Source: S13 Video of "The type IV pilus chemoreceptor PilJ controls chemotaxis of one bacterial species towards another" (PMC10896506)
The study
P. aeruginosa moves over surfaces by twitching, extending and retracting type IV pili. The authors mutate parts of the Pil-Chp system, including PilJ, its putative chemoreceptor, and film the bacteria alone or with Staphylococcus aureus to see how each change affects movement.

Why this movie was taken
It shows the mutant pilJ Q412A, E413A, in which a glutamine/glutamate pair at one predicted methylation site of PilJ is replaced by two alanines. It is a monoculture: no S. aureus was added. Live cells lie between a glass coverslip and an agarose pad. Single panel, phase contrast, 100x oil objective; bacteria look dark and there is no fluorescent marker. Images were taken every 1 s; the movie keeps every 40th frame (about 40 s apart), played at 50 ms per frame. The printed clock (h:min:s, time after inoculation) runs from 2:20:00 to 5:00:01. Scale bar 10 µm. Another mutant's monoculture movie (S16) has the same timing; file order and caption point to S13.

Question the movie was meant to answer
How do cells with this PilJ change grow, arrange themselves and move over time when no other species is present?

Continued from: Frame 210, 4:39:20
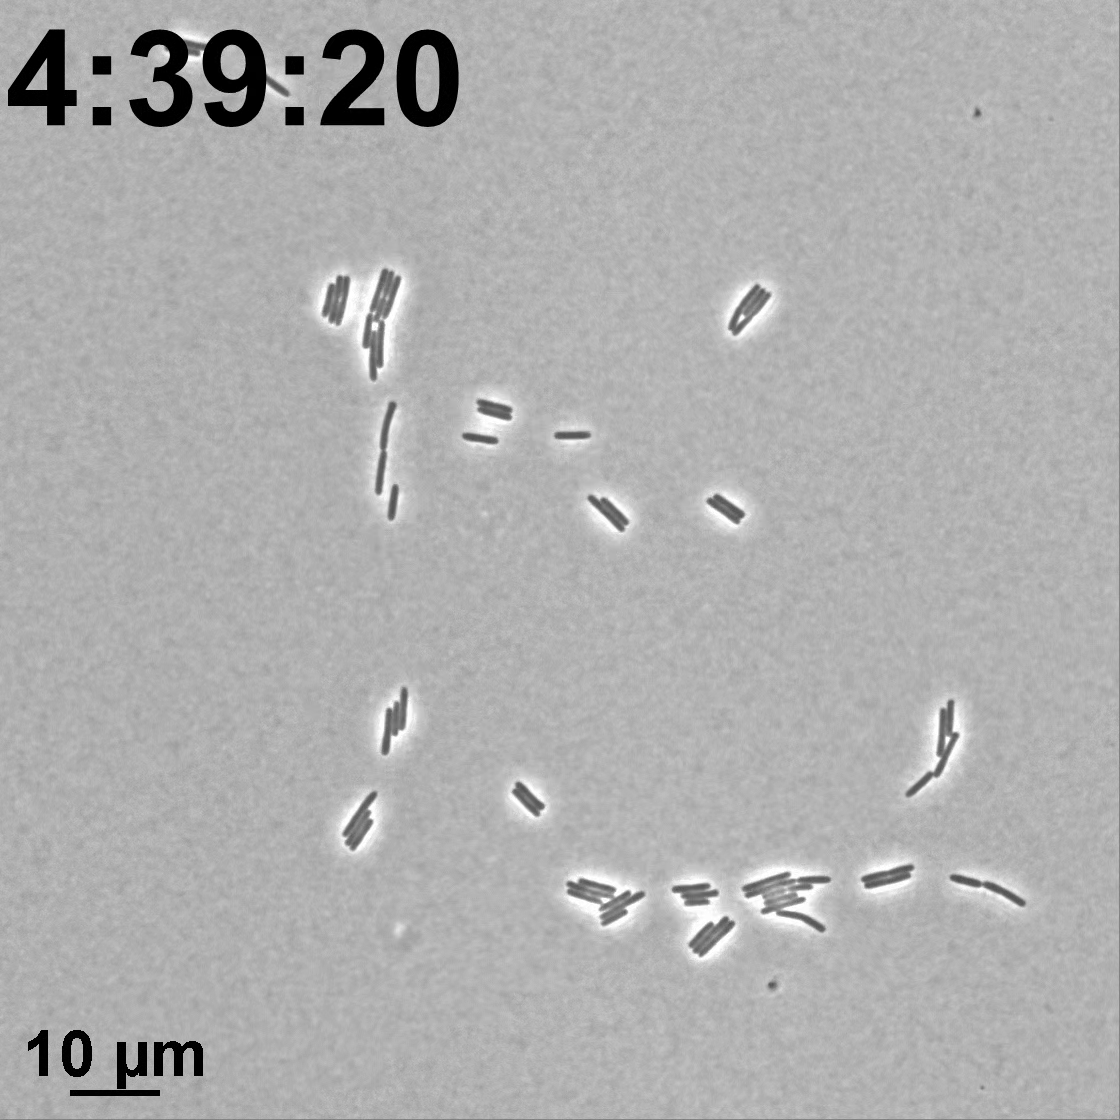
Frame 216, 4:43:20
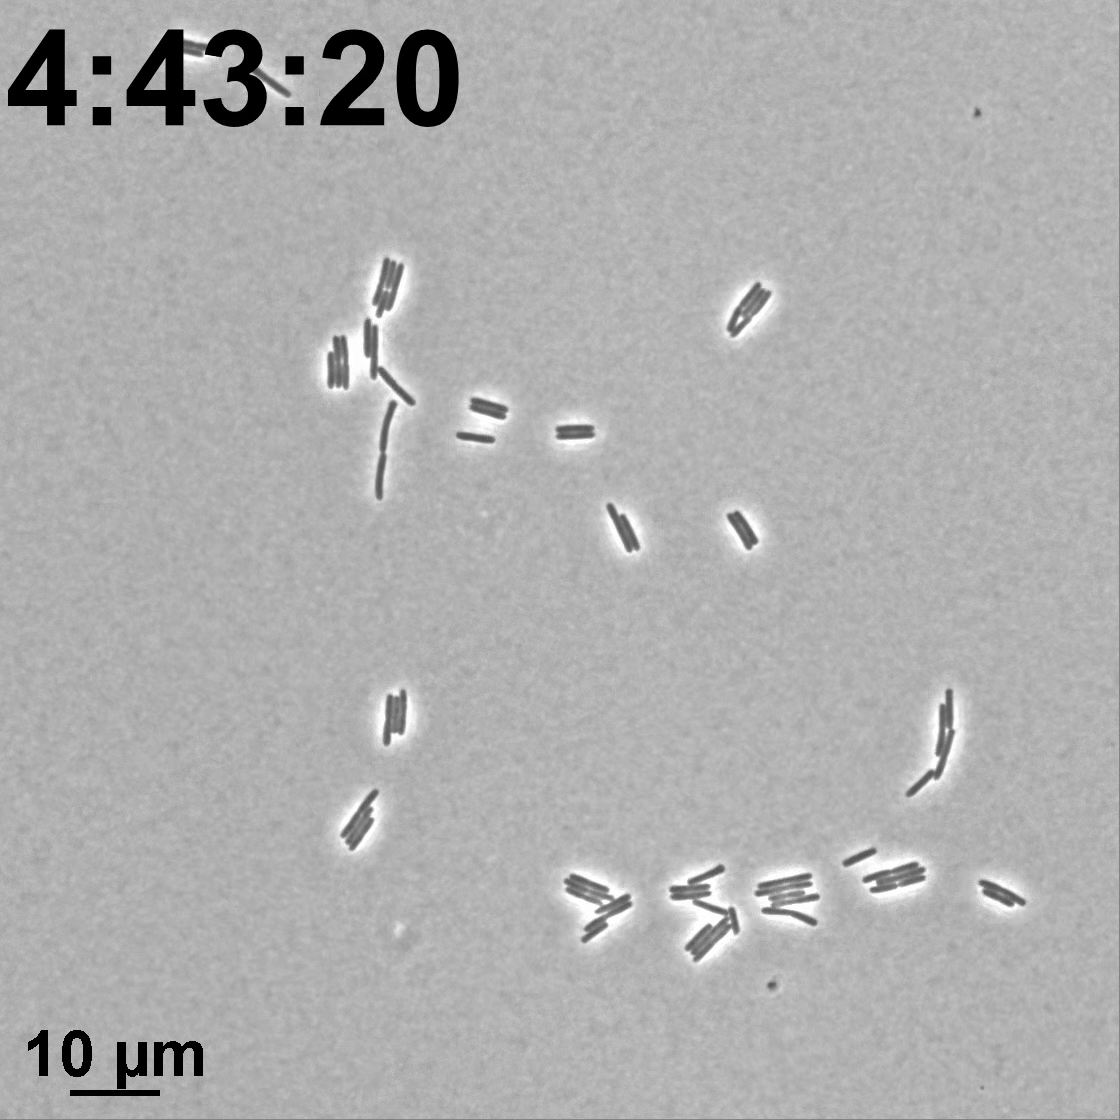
The bacteria keep twitching between groups, with small rafts acting more as temporary stops than as traps. The lone rod parked beside the end-to-end pair swings away and covers about 6 µm in 40 s, or 9 µm/min. It pauses, then reaches another single rod. One of those two continues, lines up end to end with the next lone rod and settles flank to flank by 4:42:40; their close contact makes its identity uncertain.

A nearby pair travels about 7 µm in 40 s, roughly 11 µm/min and so as fast as any lone run, and merges with the end raft of the crowded row. Rods then link much of that row into a chain before it separates into clusters again, with one rod left alone and the former pair enlarged to about four. Pilus pulling through brief cell contacts could cause this mixing.

Elsewhere, an intact trio creeps about 7 µm over four minutes, while a rod pivots out of the neighbouring group toward the end-to-end pair. At the row's far end, another end-to-end pair folds flank to flank. Division cannot explain these exchanges. The trio's rods, about 5.5 µm long, are faintly notched at midcell, so a third round is approaching, though no completed division is clear.

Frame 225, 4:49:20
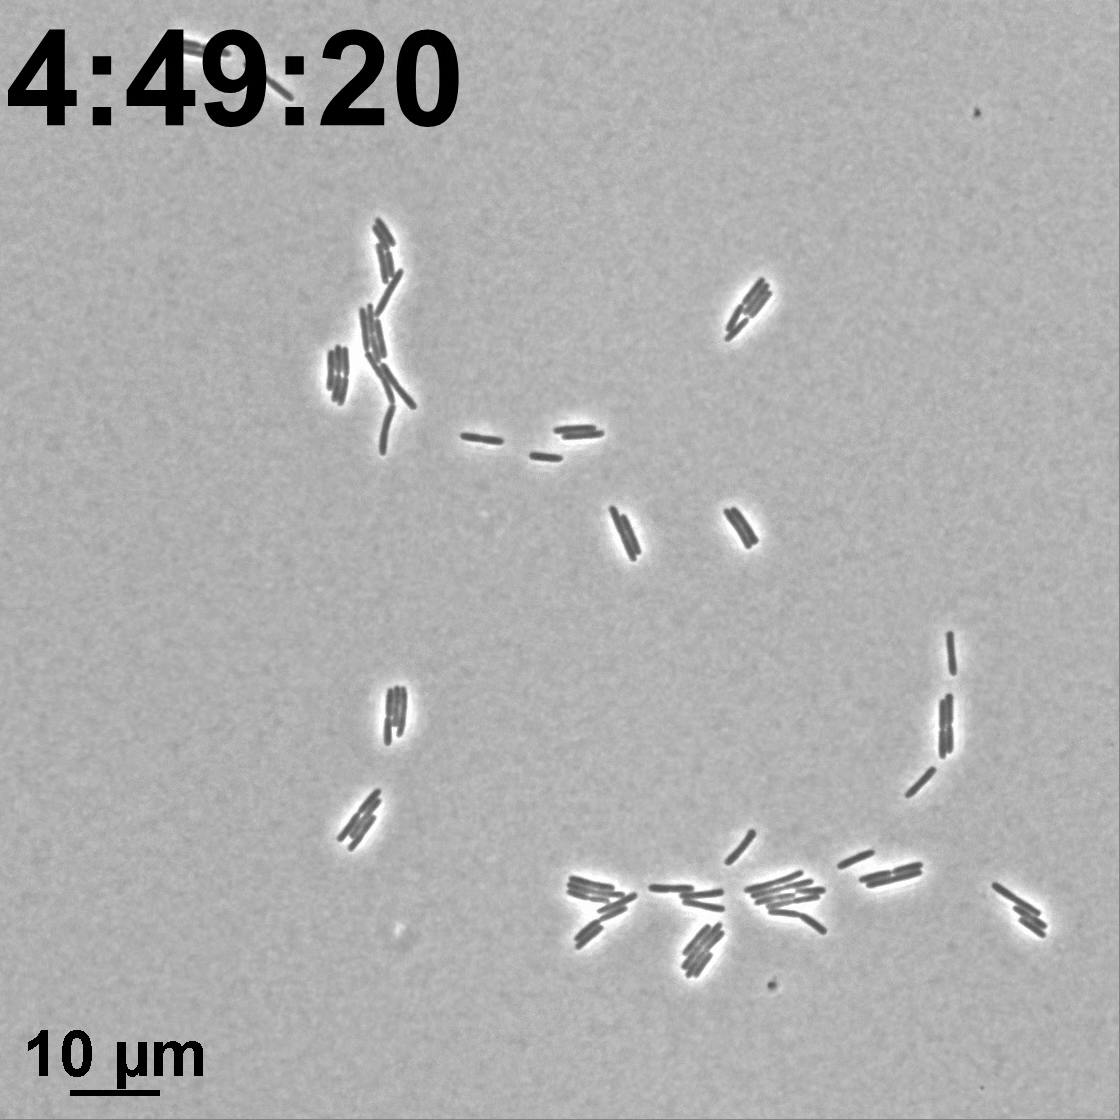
A third round of division begins while the bacteria exchange members in opposite directions, so no shared direction guides them here. The creeping trio resolves at midcell into two tiers by 4:49:20, two long rods in the right-hand chain develop a matching midcell gap, and rods in the small upper raft are separating too. About 40 minutes after the second wave, this fits the earlier doubling estimate.

Between 4:45:20 and 4:46:40 a short rod emerges from the upper branched group. It overlaps a resting single rod, passes it at up to about 8 µm/min and reaches the pair beyond. The bypassed rod follows briefly: it slides about 5 µm to lie beside the short one at 4:48:40, then is back near its old place 40 s later. Growth cannot reverse like this; pulling from alternate poles, or a contact that pulls and then releases, could. Its greater length, about 4.6 µm, keeps the two apart.

Meanwhile the neighbouring side-by-side pair twitches about 9 µm the other way into the branched group. That group draws in the end-to-end rods below it, which shift 4 to 5 µm after 4:48:00, while the raft above unfolds into a chain bridging to it. In the right-hand chain, one rod leaves its relatives by several micrometres.

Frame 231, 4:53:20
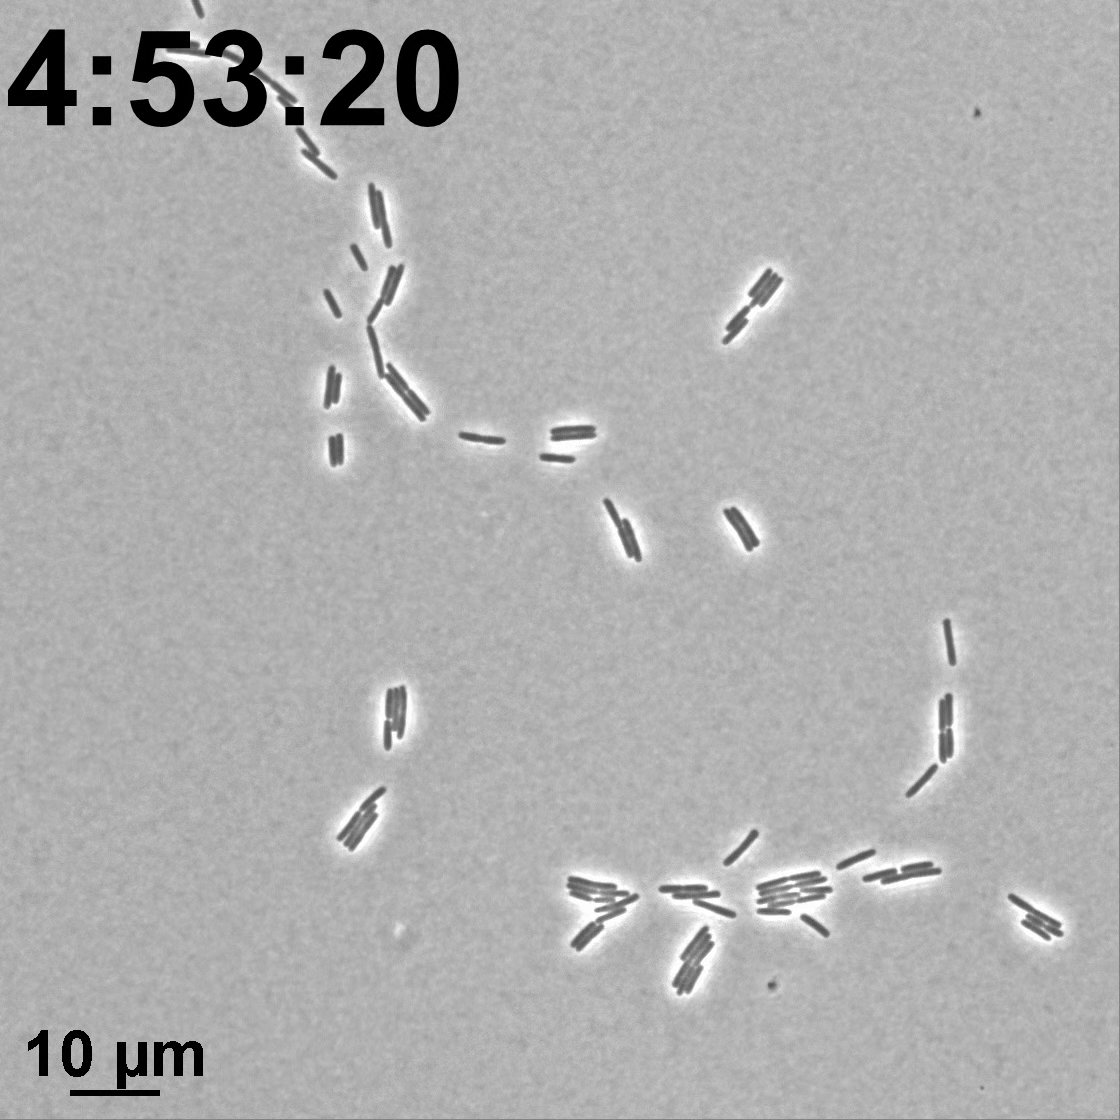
A third division wave is now under way, and the bacteria again twitch apart in several directions. The middle raft unfolds into the cells above, and by 4:50:40 the column has parted. The upper cells then separate into a pair and a packet that stretches almost into single file, carrying cells about 13 µm to join relatives near the field edge. One short trailing rod apparently drops out and backs up about 4 µm, possibly through a polarity switch. The cells left behind bunch up, then bridge the gap again by 4:53:20.

The neighbouring two-tier raft, freshly made by division of the trio, first releases one newborn rod about 3.4 µm long, at 5 to 6 µm/min. Its remaining pairs then separate near the division plane: the lower pair moves off in the opposite direction while the upper one lags. Lasting pole-to-pole attachment is therefore unlikely to hold tiers together.

Other groups divide as well. The small upper raft parts into long-axis tiers and sheds a packet of short rods, the central raft of the lower row shows midcell gaps, and a long kinked rod at its edge separates into two cells. Not all are in step: a stationary lone rod only lengthens, from about 4.6 to 5.1 µm.

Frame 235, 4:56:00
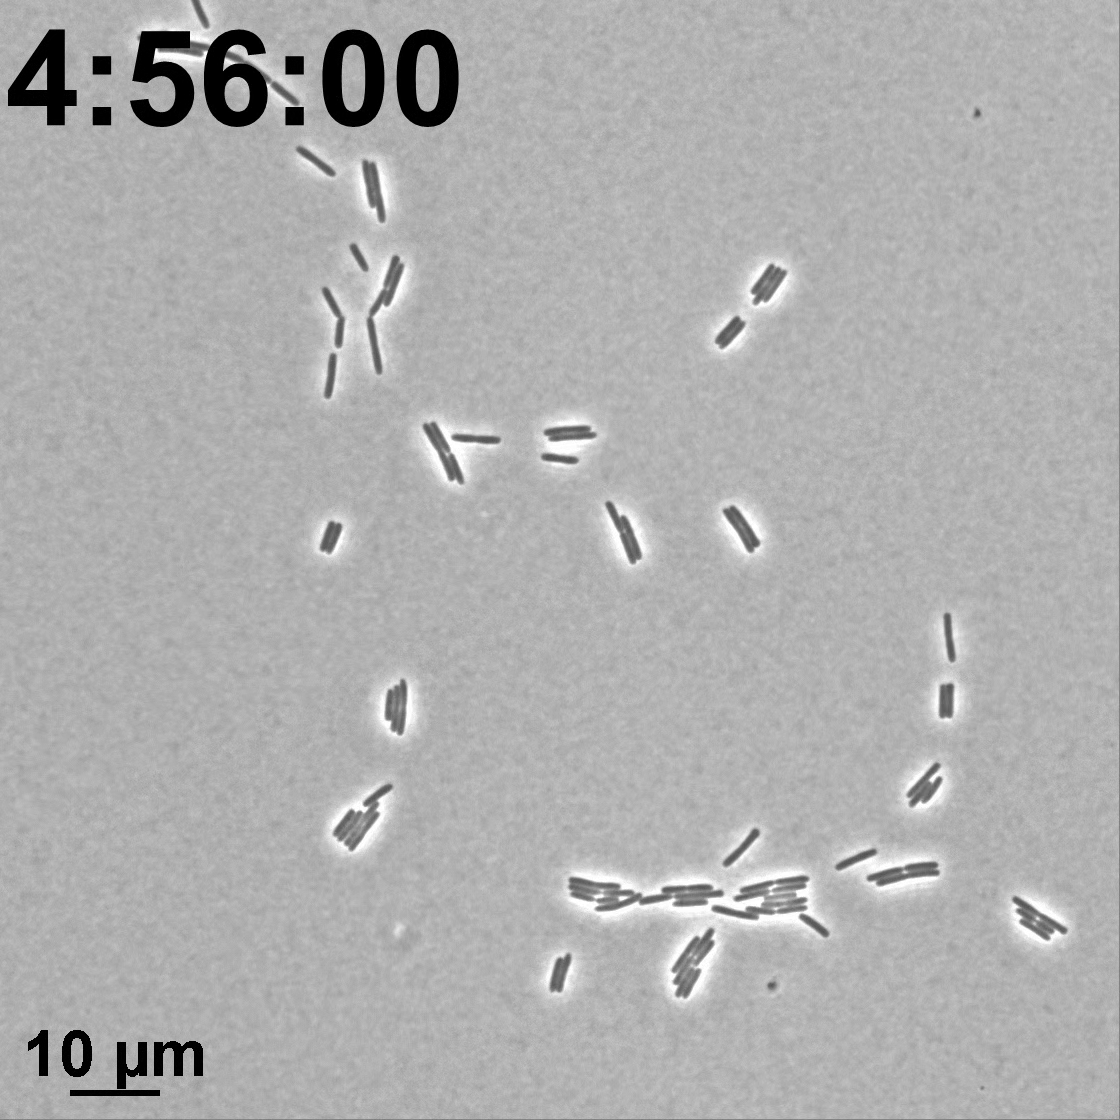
The bacteria keep splitting groups and immediately rebuilding them, and the split again falls between tiers of newborn sister cells. In the right-hand column, the foursome made by the recent division parts after 4:54:40; its lower pair twitches about 5 µm down to the oblique rod and lies flank to flank with it as a trio, while the upper pair shifts only slightly.

A raft of about four leaves the branched column, advancing at up to about 5 µm/min, then slows once it touches a lone rod. Contact could have slowed it, through adhesion or pilus attachment, but other packets have stopped in the open. The short side-by-side pair of daughters covers about 10 µm of empty surface at a steady 3 to 4 µm/min, whereas the pair behind it slides into single file and meets a lone rod pole to pole.

In the lower row, one pair departs by about 5 µm as its former neighbours bridge into a continuous line. The third division wave continues: the central raft and the packet below the row both show two tiers of short rods. Division again supplies movers, but sister tiers do not all leave.

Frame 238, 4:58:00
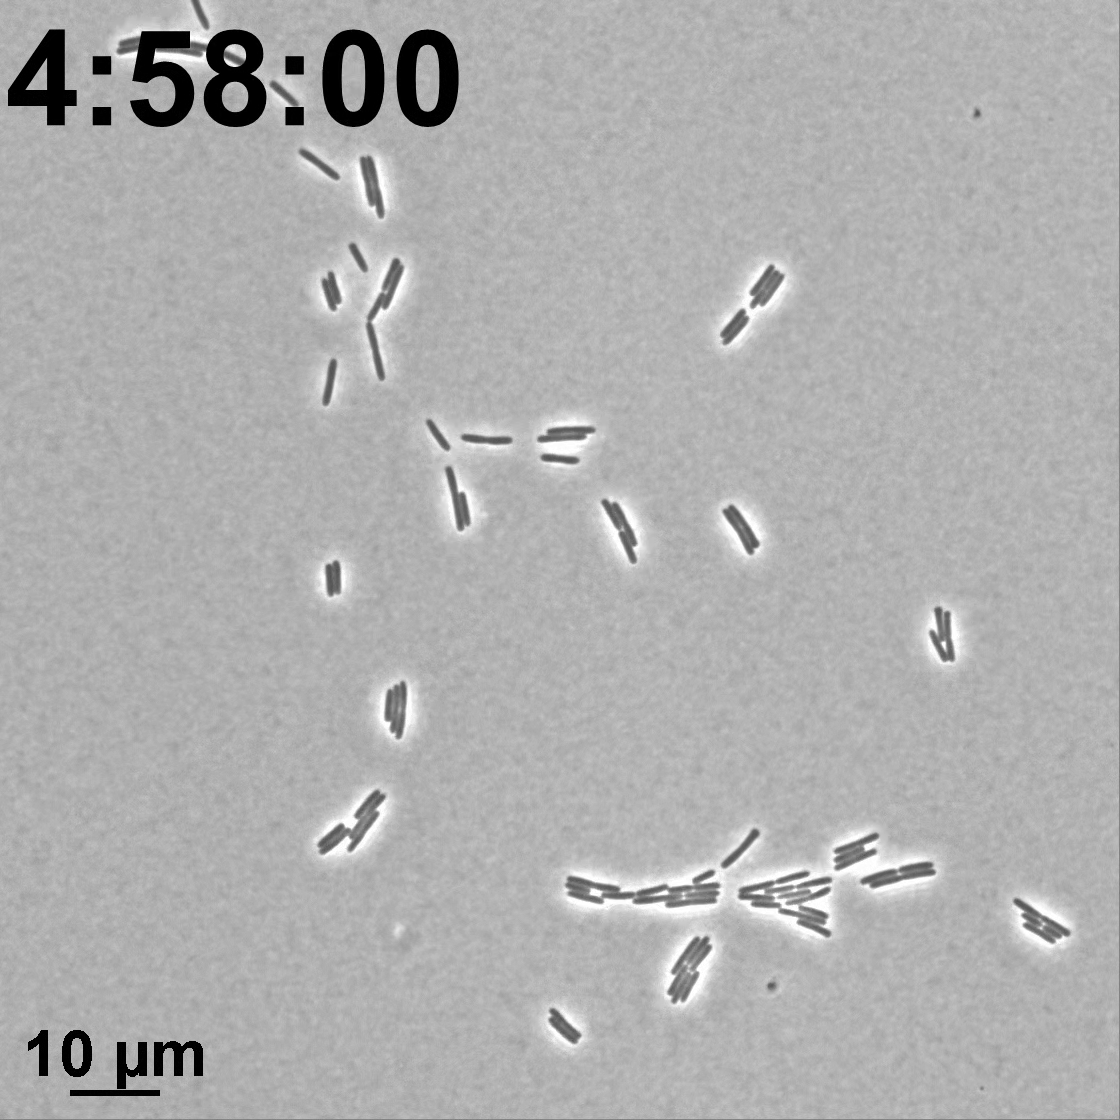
The bacteria keep swapping partners, and in the right-hand column sister tiers now clearly travel apart. The upper pair covers about 7 µm to reach the lone rod ahead and slides in flank to flank. The trio joined by the lower pair twitches roughly 10 µm the opposite way and joins the end of the lower row. Neither direction is favoured, so an attractant gradient is an unlikely guide.

A lone rod in the middle chain advances about 3 µm toward the nearby pair, then retreats about 2 µm within the next 40 s. Pulling from its opposite pole would explain this reversal and suggests the mutant can still switch polarity, though a brief tether could also drag it back.

The group beside it lets its lower rods go about 5 µm, leaving one behind. Two end-to-end short rods fold side by side, and the lower row opens a gap as one raft fans out. Many movers are short daughters of the third division wave, while other rods are still elongating, so this wave is spread over more than ten minutes.

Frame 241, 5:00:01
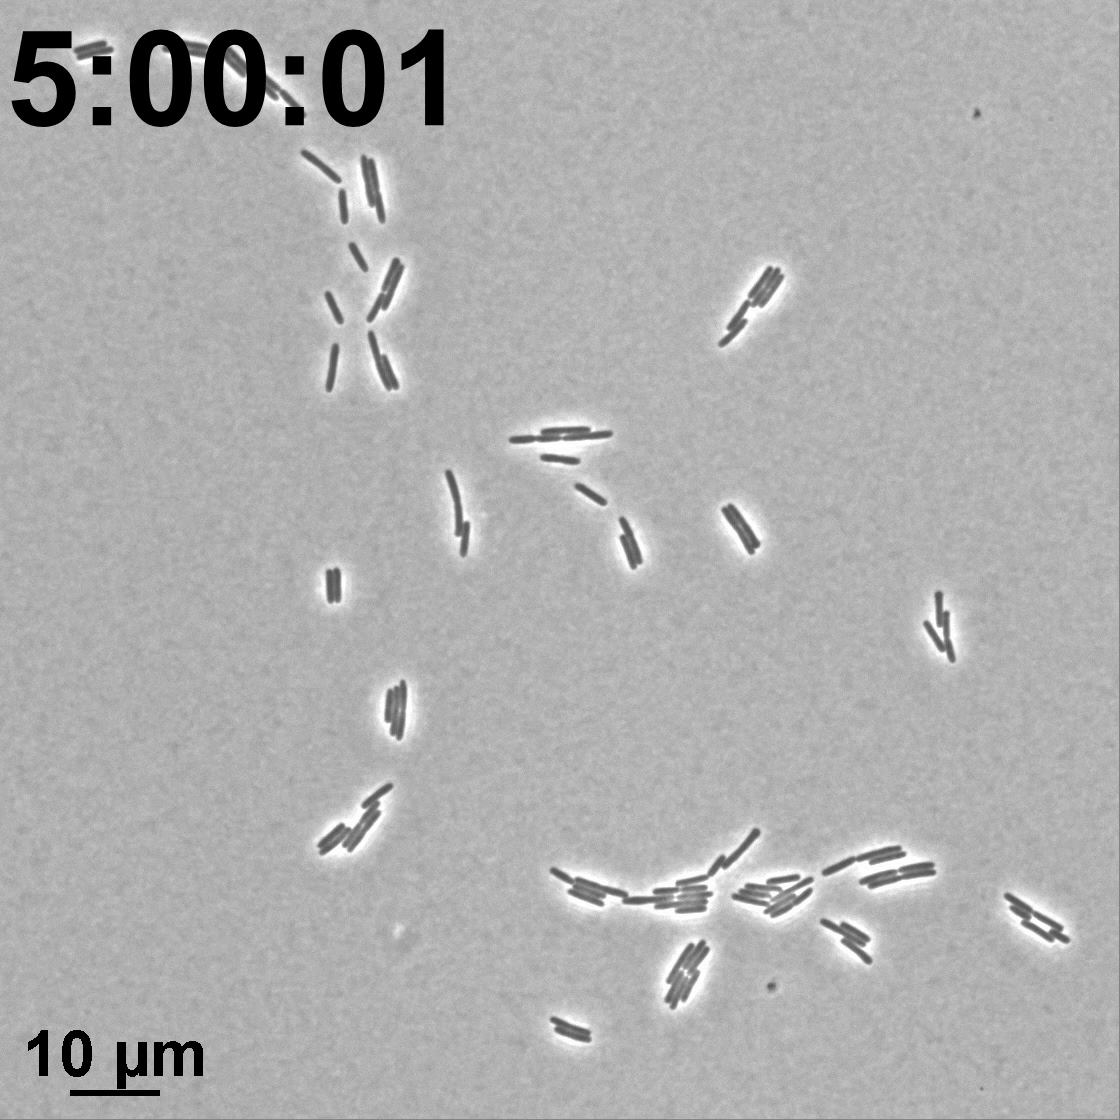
Even brief pole-to-pole contact does not capture a twitching cell. In the upper-left group, a side-by-side pair shears apart and one rod slides to a lone short rod, forming a brief V. It then passes on to the oblique rod beyond, covering about 6 to 7 µm in the last 40 s (roughly 10 µm/min), while its former partner barely moves. Only one partner's pili may have been pulling, with adhesion too weak to hold it.

In the middle chain, neighbours leave in opposite directions: a short rod twitches up to another group and aligns flank to flank, while the long rod joins the pair on its other side. Several other pairs slide toward single file, and a three-rod packet drops off the lower row.

The third division wave is well advanced by the end, with short daughters in many groups, though some pairs of long rods have yet to divide. Alone, this mutant grows, pauses in small rafts and disperses by twitching singly or in packets. Whether the PilJ change alters that balance needs the parental strain.

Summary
Twitching *P. aeruginosa* cells pull themselves across the glass-agarose interface, most likely by extending and retracting type IV pili, while growth and division keep supplying new cells. About eight founders at 2:20 reshuffled and merged by 2:40:40, then broke apart between about 2:50 and 2:54, with rods leaving in both directions at up to 7 µm/min, too fast for growth. By 3:00:40 there were about 16 cells. A roughly synchronous division wave gave about 30 by 3:40:40, and groups then released short daughters at different times. A second, looser wave ran from about 4:05 to 4:35 and a third from about 4:45 onward, consistent with a doubling time of 40 to 45 minutes. From 4:30 to 5:00, singles, pairs and small packets left one raft and joined another, lone cells and pairs alike at up to about 11 µm/min. Weak adhesion, perhaps partly through pili, probably lets rafts hold cells briefly. At 5:00:01 scattered small groups cover much of the field, many made of third-wave daughters.

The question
This movie answers it clearly for behaviour in monoculture, and only partly for the effect of the PilJ change. Cells with Q412A, E413A grow, divide and twitch. They form compact rafts (2:20:00, 3:40:40), which repeatedly split into singles, pairs and small packets. The 4:30:40, 4:49:20 and 5:00:01 frames show dispersed groups, and the closely spaced frames between them show continual partner exchange, so this mutation does not abolish motility. No common direction appears. The paper's wild-type monoculture movie (S1) looks very different: from about the same cell area at 3 h, one cohesive patch still holds about 98% of the cell area near 5 h, with only a few cells at its rim leaving, whereas the mutant's largest cluster holds under 20%. The mutant therefore seems to disperse earlier and in smaller units, but this compares one field of each; replicates and tracking are needed. The response to *S. aureus* was not tested here.

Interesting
1. Sisters often behave differently: near 4:20 one daughter joined the adjacent pair while the other ran about 6 µm in 40 s, and near 4:34 another ran about 7 µm in 40 s while its sister barely moved. Unequal inheritance of pilus machinery or cAMP could explain it. The contrast is clear; the cause is a guess. Test with labelled pili, a cAMP reporter and lineage tracking.

2. End-to-end pairs sometimes fold flank to flank before travelling (around 4:38). Alignment could combine both cells' pulling, or just precede departure by chance. Confidence is low, from few cases. Test by measuring folding and departure in the 1 s images, with *pilA* and *pilT* mutants as controls.

3. Some sites stay occupied while neighbours leave: the central lower-right group, including one oblique rod at its edge, looks similar at 3:40:40, 4:30:40 and 4:49:20, although individual identity is uncertain, and a three-rod packet leaves from that edge only just before 5:00. Local exopolysaccharide or surface adhesion could retain cells. Occupancy is moderately secure, retention less so. Test with Psl staining and Psl-deficient mutants.

